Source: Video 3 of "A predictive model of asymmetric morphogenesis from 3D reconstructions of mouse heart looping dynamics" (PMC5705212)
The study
The authors reconstruct the shape of the embryonic mouse heart tube in 3D at successive stages around E8.5, and combine this with cell labelling, live imaging and computer simulations to study how the tube loops.

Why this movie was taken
It follows individual cells in a living, cultured embryo between stages E8.5f and E8.5g. The embryo is Polr2a-CreERT2/+; R26R-tdTomato/YFP, given a low dose of tamoxifen so that cells are labelled as a mosaic and can be tracked; red is presumably tdTomato and green YFP (the colours are not stated). Two-photon imaging, ventral side facing the objective; the paper's track measurements take vertical as cranio-caudal and horizontal as lateral. One stack per minute is stated (19 sections, 4 µm apart, 0.83 µm pixels); whether a single section or a projection is shown is not stated. A circle in the first frame marks an arterial pole cell (the arterial pole is the cranial end of the heart tube). Headfold cells serve as reference. A clock is printed, reaching 1 h 49 min; no scale bar is visible in the frames supplied.

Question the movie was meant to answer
How does a cell at the arterial pole move, in direction and distance, compared with headfold cells?

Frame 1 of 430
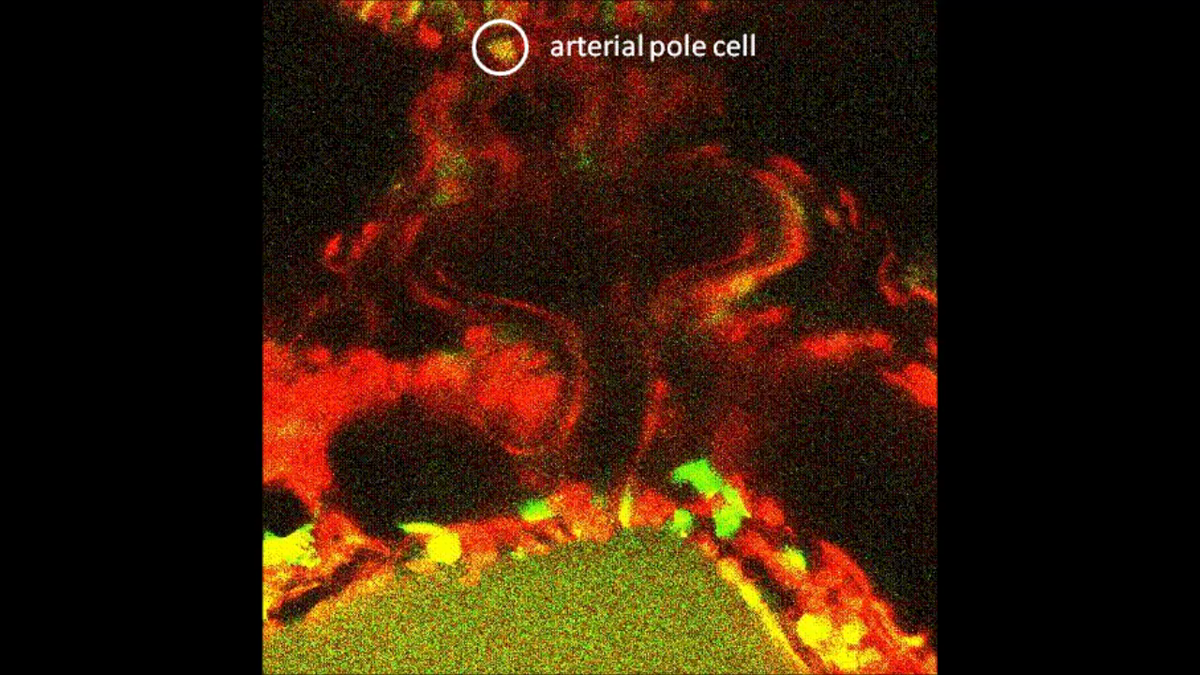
The system is the looping heart of a living mouse embryo at about E8.5, seen ventrally with the head end up. At this stage, the tube normally has a contractile myocardium around a thin endocardium, separated by cardiac jelly. It is anchored cranially at the arterial pole and caudally at the venous pole. As progenitors from the second heart field add cells at the poles, the tube elongates between these attachments, and left-right differences at the poles are thought to bias how it buckles into a helix.

Here the tube wall is visible as thin, curved, partly paired contours around dark interiors, consistent with myocardium and endocardium separated by jelly and lumen. The tube bulges to both sides mid-length and narrows caudally, with unequal side profiles, so it is probably already losing symmetry. The brighter cells lining the caudal arch probably belong to the venous pole and the foregut entrance.

Cre recombination has marked cells as a mosaic: some appear to carry YFP, many tdTomato, and some both. The circled arterial pole cell seems to express both, giving it a distinctive mark to follow. Headfold cells will serve as reference, separating arterial pole movement from drift or growth of the whole embryo. One frame cannot yet show any displacement.

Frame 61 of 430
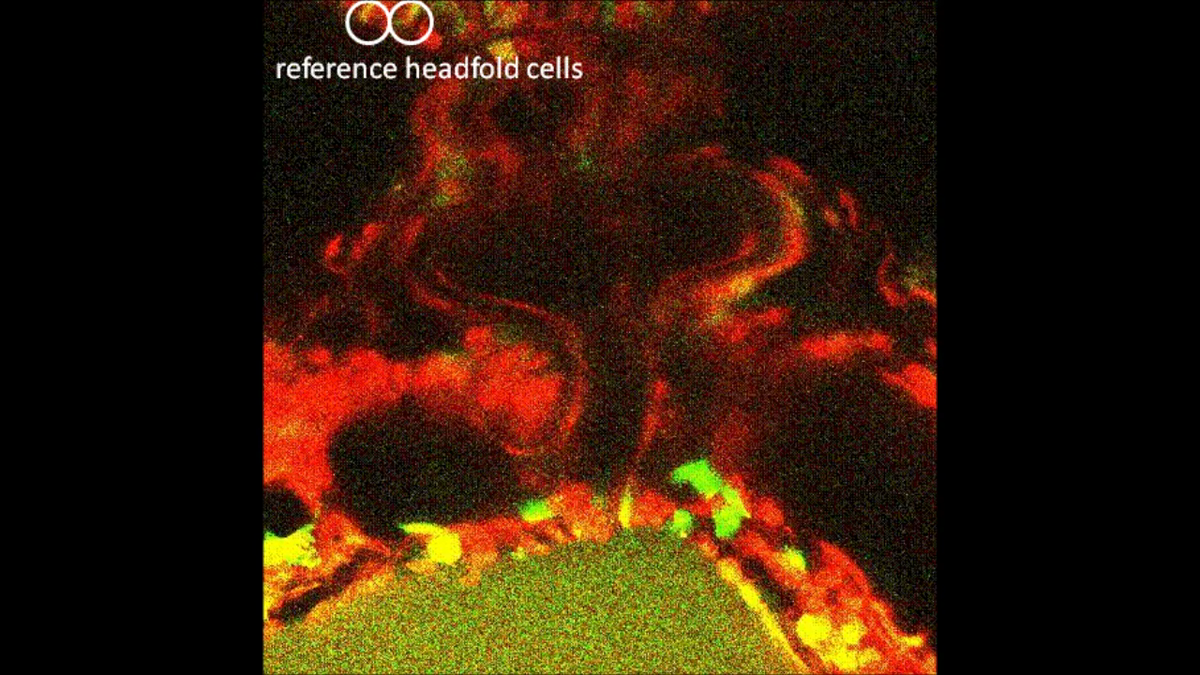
The embryo has not visibly changed: every cell and every stretch of the tube wall keeps its place, and even the grain of the image is the same, so this is a held opening image. It therefore cannot tell us whether the heart is beating or quiet, or whether the arterial pole is still.

What is new is the identity of the reference: two neighbouring headfold cells at the cranial edge, slightly cranial and to one side of the arterial pole cell. They lie in head tissue outside the heart tube. If the whole embryo drifts, both populations should shift together. If the arterial pole is displaced relative to the head, for example by local growth, tissue rotation or tension from the elongating tube, the spacing or angle between them should change. Because the headfolds also grow and bend at this stage, they are a moving reference, so any displacement will be relative.

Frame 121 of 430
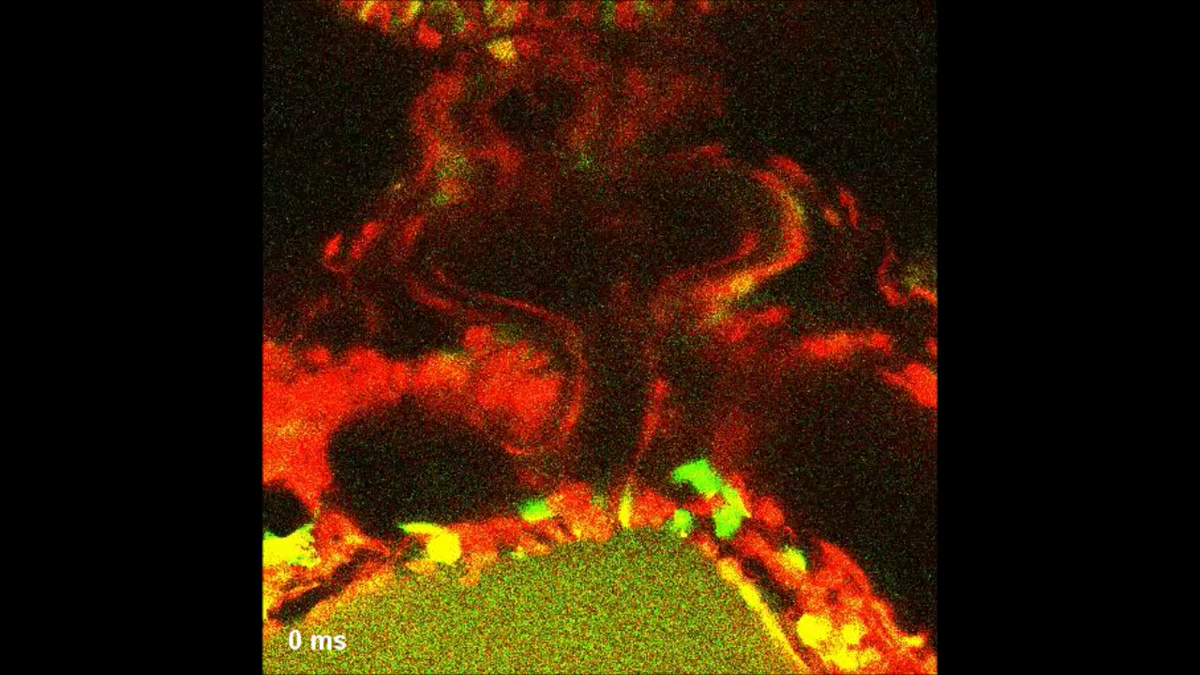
The embryo has still not moved. The heart tube wall, the arterial pole and the headfold cells hold the same positions, and the clock now reads zero, so this is the starting configuration and not a period of biological quiet. The arterial pole cell begins just caudal and to one side of the two headfold cells, and later displacement should be judged against that spacing.

From here, two kinds of movement could overlap. Mouse hearts at this stage normally already contract, with a cycle of a second or so. One stack per minute would catch the wall at arbitrary points in the beat, so contraction would show as back-and-forth jumps of the wall. Growth, cell addition or rotation at the arterial pole should instead accumulate slowly in one direction. Only a sustained shift relative to the headfold would therefore point to morphogenesis at the pole.

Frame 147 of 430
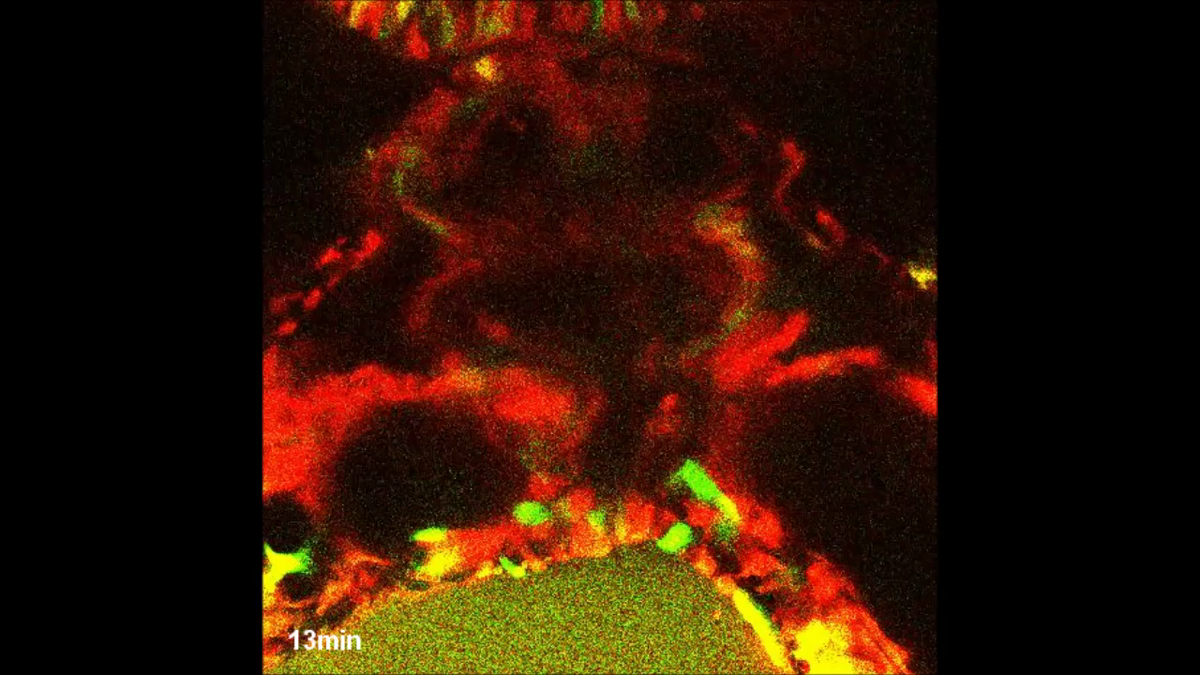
The heart is beating, as the third note anticipated. On the side with the more prominent bulge, the tube wall is expanded at the start, drawn inward at 2 min, bulging again at 4 and 6 min, drawn in at 8, fully expanded at 11 and intermediate at 13. Growth would not reverse like this, so one-minute sampling is probably catching myocardial contraction and relaxation at random phases. The thin cell layer outside the tube, probably pericardial wall, shifts with it, as if passively pulled.

The arterial pole cell does two things. The double-labelled cell I take to be the circled one is jogged caudally and back by up to half a cell width as the tube changes shape. Beneath that, it moves steadily away from the midline by nearly a cell diameter (towards the embryo's right, if the view is not mirrored). The nearby headfold cells move the same way by about half as much, so the pole cell begins to close the sideways distance to them. At matched expanded shapes (start and 11 min) its caudal shift is only about a quarter of a cell width, no more than that of headfold and foregut, so it is probably whole-embryo drift.

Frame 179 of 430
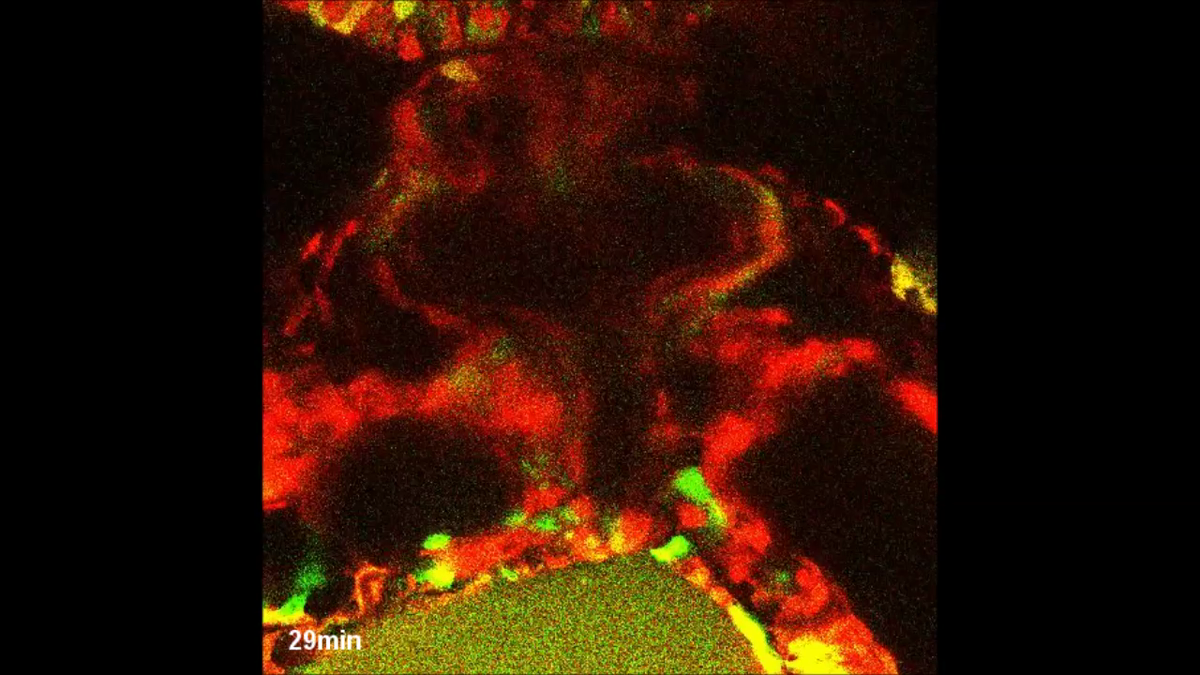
The arterial pole keeps shifting sideways, towards the embryo's right if the view is not mirrored, while the heart goes on beating. The arterial pole cell creeps laterally by a little over one cell width, faster after about 23 min. The nearby headfold cells move the same way by about a third as much, so the pole is being displaced relative to the head. At matched rounded shapes (15 and 29 min) the pole cell also lies about half a cell width further caudally, but the foregut edge descends as far, so that part may be drift.

Contraction cannot easily explain the sideways trend: the tube has nearly the same shape at 13 and 18 min, and again at 23 and 26, yet the cell sits further laterally each time. Rotation or asymmetric growth at the pole could drive it, but a tilt of the embryo is not excluded.

The tube is indented at 13 and 18 min and rounded at 15, 21 and 29. The venous pole tissue also changes shape between samples, so it is probably contracting or being pulled by the beat.

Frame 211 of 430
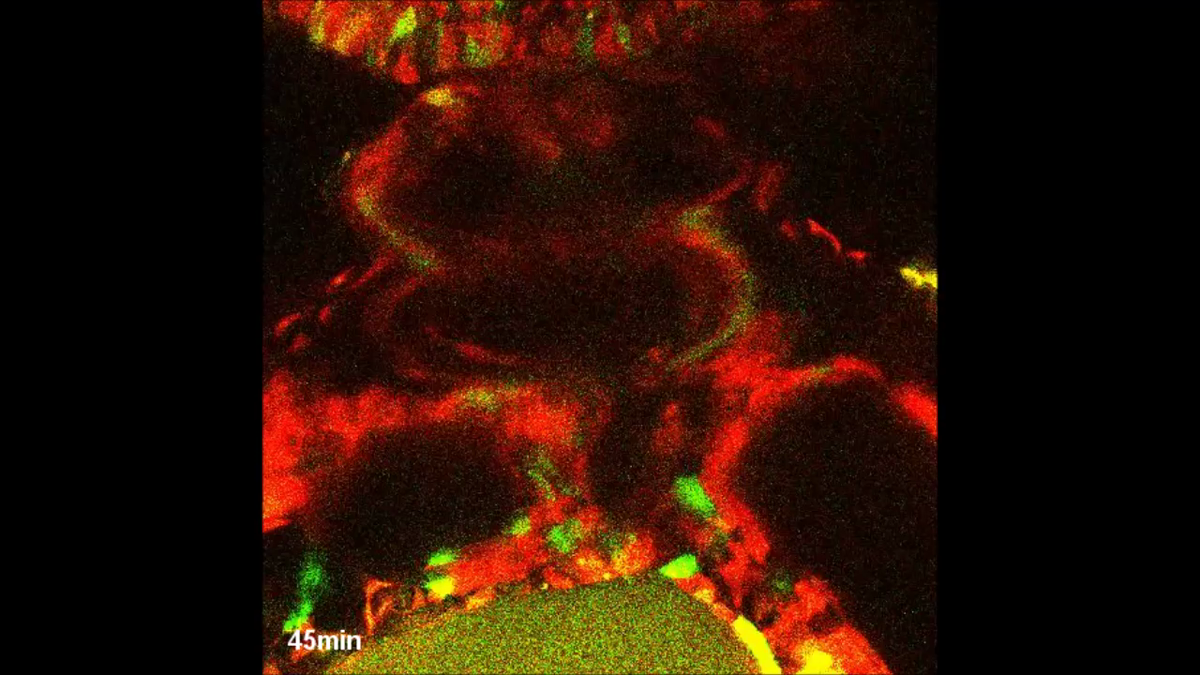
The arterial pole goes on shifting sideways relative to the head. The pole cell moves laterally by close to one cell width, in the same direction as before, while the nearby headfold cells hardly move sideways. It also moves caudally, but the headfold cells descend about as far, so most of the caudal part is probably drift or tilt of the embryo. The tissue over the foregut descends somewhat less.

The beat still jogs the pole cell. Comparing images with matching tube shapes (29, 34 and 42 min; 31 and 39; 37 and 45) shows the cell progressively further lateral, so the beat does not explain the trend. Rotation or asymmetric growth at the pole remains likely, though neither is shown.

The tube wall pinches and bulges at different levels. Peristaltic contraction could do this, but scanning slower than the beat could also mix phases within one image.

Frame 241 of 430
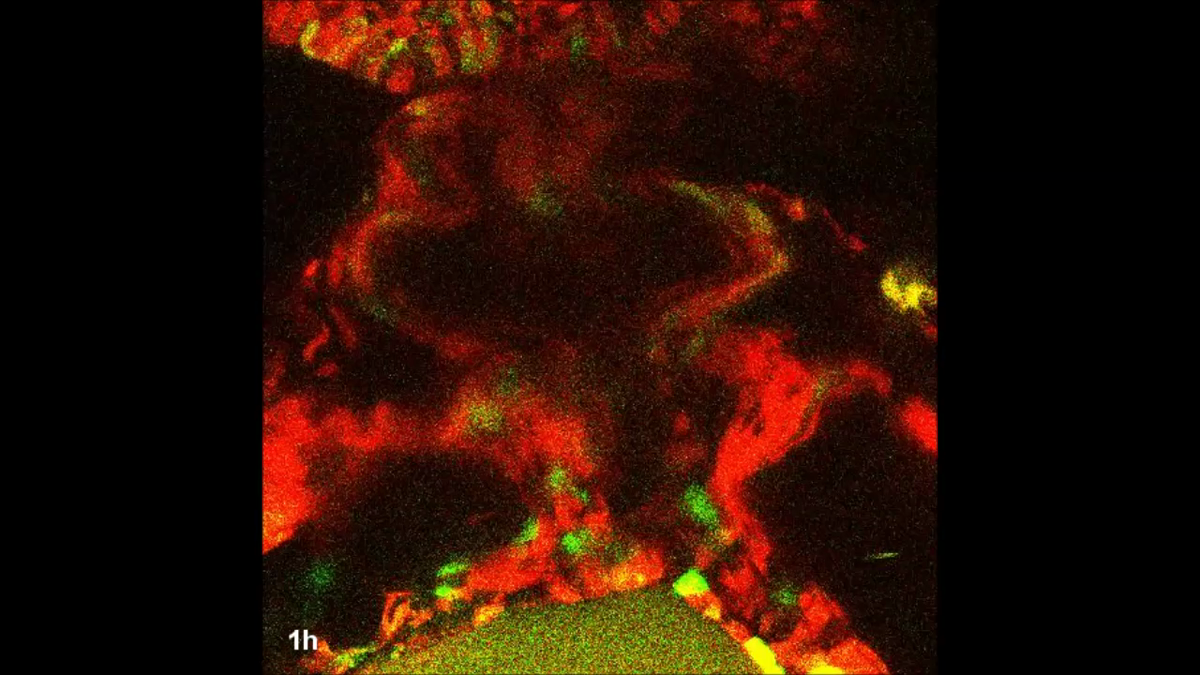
The arterial pole's sideways movement slows. Between images with a similar tube shape (47 min and 1 h), the pole cell moves laterally by about half a cell width and caudally by slightly more. The nearby headfold cells descend nearly as far and drift about half as far in the same lateral direction, so only a small sideways displacement of the pole relative to the head accumulates here.

The tissue at the foregut edge keeps descending at about the same pace, but now drifts the opposite way laterally. Some headfold cells appear in new cross-sections and a YFP cell beside the foregut fades, probably because the embryo is tilting or changing depth. So rotation or asymmetric growth at the pole remains plausible, but not all the displacement need come from it.

The beat repeats the same shapes. When the tube bulges above and below a central waist, the venous pole wall is usually thin; when it bulges at that waist, the wall is usually thicker. This fits a contraction wave linking inflow and tube, although slow scanning could mimic it.

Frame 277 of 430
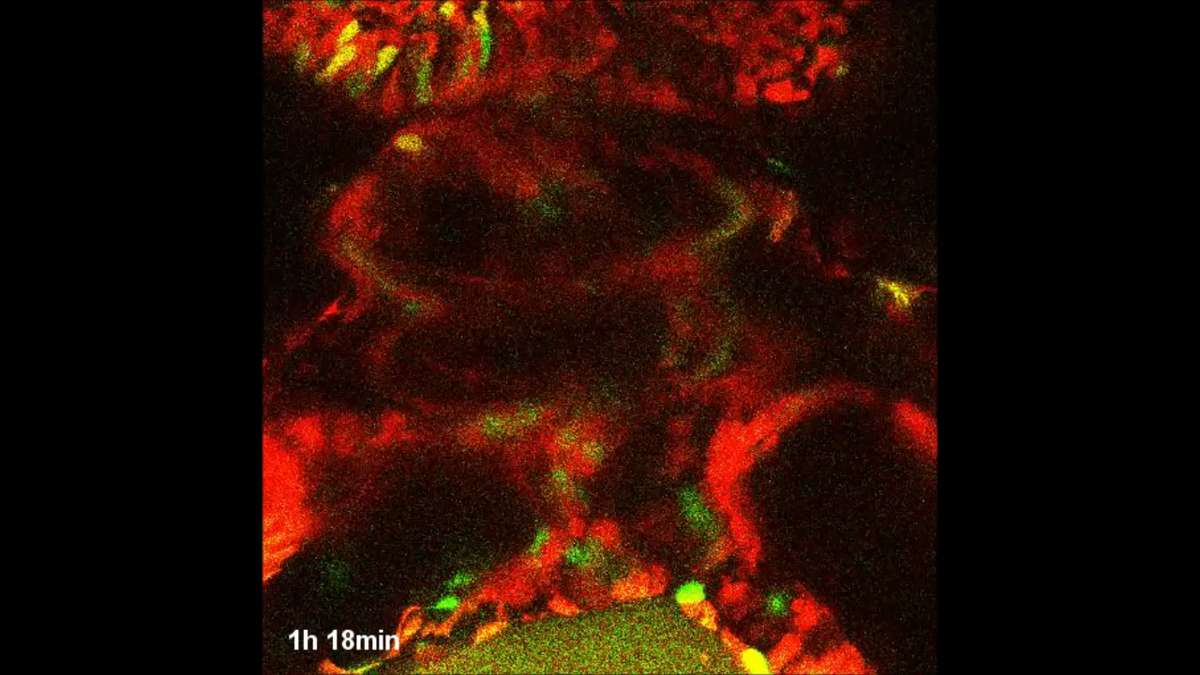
The arterial pole's displacement turns more strongly caudal: the pole cell now moves mainly caudally, while still creeping laterally. Comparing similar tube shapes at 1 h 3 and 1 h 18, it descends by about a cell length and shifts sideways by a little more than half that, so the beat does not explain the trend. The side wall of the cranial tube moves the same way. The nearby headfold cells descend only about half as far and the foregut edge still less.

Some of the pole's caudal movement may therefore be local, through tissue bending or rotation. Headfold cells sharpen or newly appear, so tilt or a change of depth may also contribute.

The beat continues, and it switches the pole cell between two appearances: a compact bright spot at 1 h 5, 1 h 8, 1 h 12 and 1 h 15, and a faint streak at 1 h 4, 1 h 6, 1 h 11 and 1 h 16. The tube shape changes with it, so each beat probably carries the cell in and out of the imaged depth. At 1 h 15 the venous pole wall is already thin while the tube still bulges cranially, probably an intermediate phase of the same cycle.

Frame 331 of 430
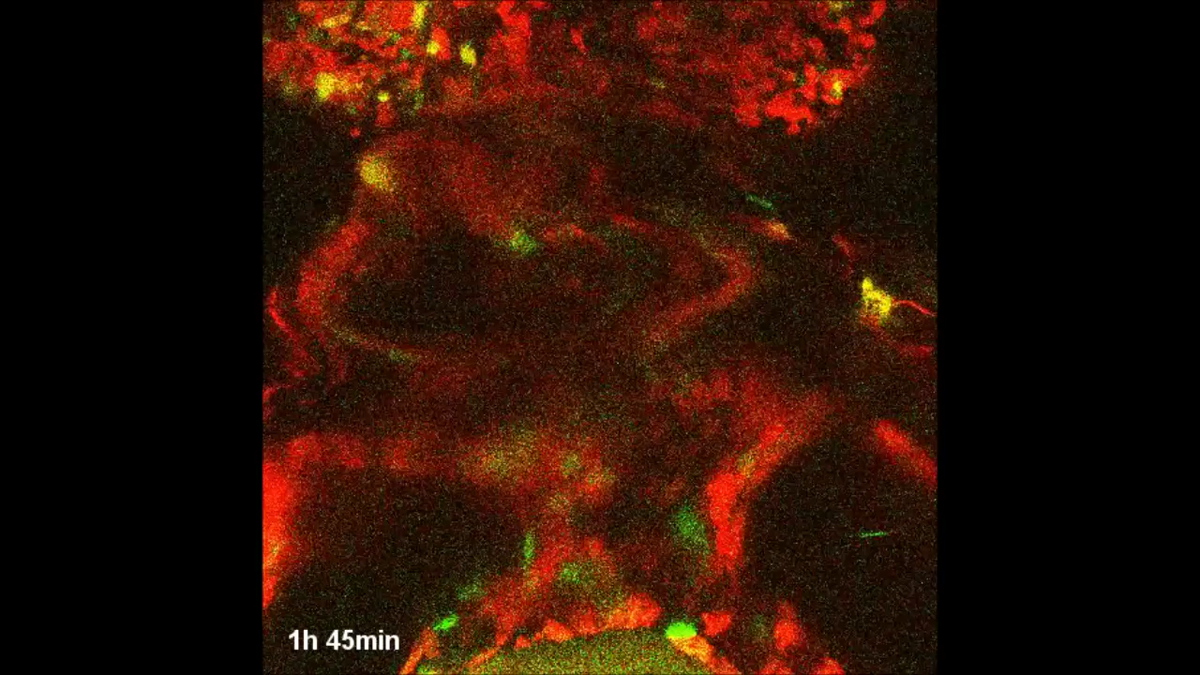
The pole's remaining displacement relative to the head is now mainly lateral. The pole cell moves laterally and caudally by a little over a cell width each. The nearby headfold cells descend about three-quarters as far and the foregut edge further than the pole, so the caudal part mostly belongs to the whole embryo. Sideways, the pole cell travels more than twice as far as the headfold cells, and the shift persists at matched tube shapes (1 h 18 and 1 h 36). A cell outside the opposite side of the tube also moves the same way, so rotation or asymmetric growth at the pole may explain only part of it.

A headfold cell, probably one of the two references, changes abruptly. It is whole at 1 h 20, becomes ragged by 1 h 26 and gives way to scattered small bright bodies around 1 h 29 to 1 h 31, while its neighbours stay intact. From about 1 h 38 one small round body stands out. It could be a dying cell breaking up, or a long cell cut at a new level.

The beat also seems to carry the pole cell in depth: it is bright at 1 h 23, 26 and 30 and again at 1 h 44 to 45, when the tube bulges mainly at one level, but faint at 1 h 27, 31 and 40, when a notch sets off the cranial tube, and also at 1 h 35, when two bulges show. Venous pole thickness keeps changing with tube shape.

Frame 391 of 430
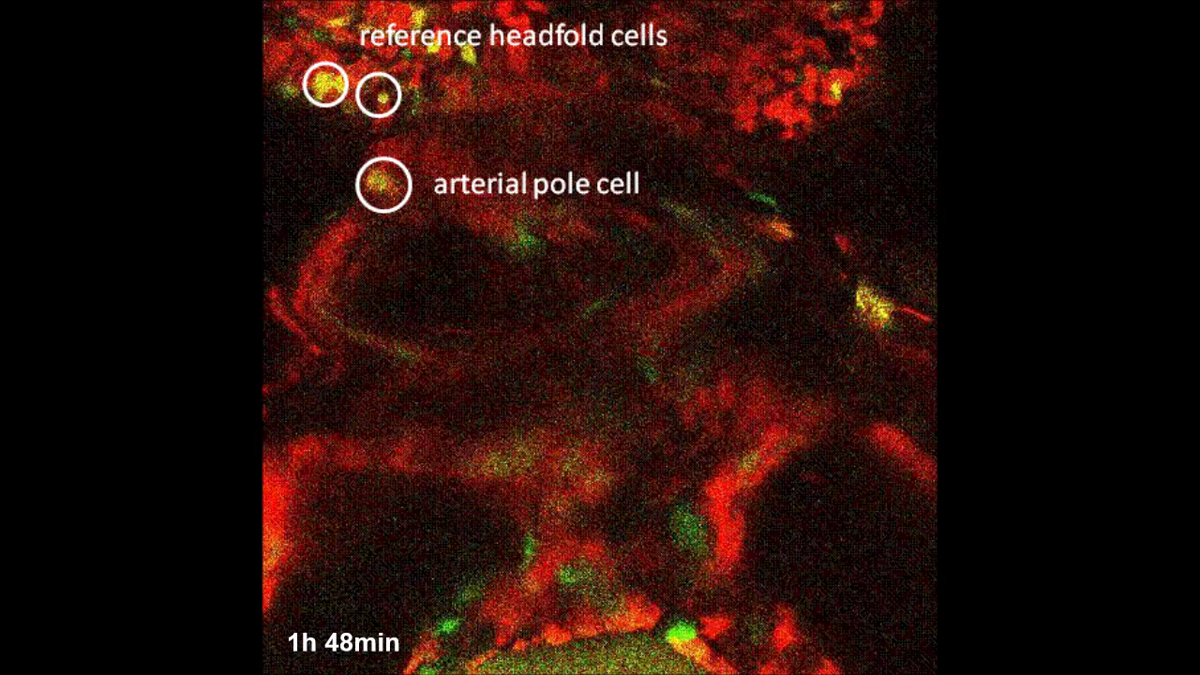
The arterial pole ends displaced relative to the head, mainly sideways. The marked cell is the double-labelled one followed since the fourth note, which supports that identification. It began well to one side of both marked headfold cells, and at 1 h 48 it lies almost directly caudal to the nearer one. Its net relative movement is therefore lateral, towards the embryo's right if the view is not mirrored, with a smaller caudal part. The nearer headfold mark now encloses only a small round body, so it may not be the same object as at the start.

Between 1 h 45 and 1 h 48 the pole cell slips slightly caudally and back towards the midline, while the nearby headfold cells show almost no net movement. It nearly vanishes at 1 h 47, is clear again at 1 h 48 and is lost once more at 1 h 49, each time with a change of tube outline. This is probably a beat-driven jog and depth shift, not a reversal of the trend. The labelled view then returns to the 1 h 48 image and holds it, so the stillness is not cardiac arrest.

A rotation of the arterial pole, known from other work on mouse heart looping (PMC5705206, PMC12135939), would fit the path. One cell in one view cannot separate it from asymmetric growth or residual tilt.

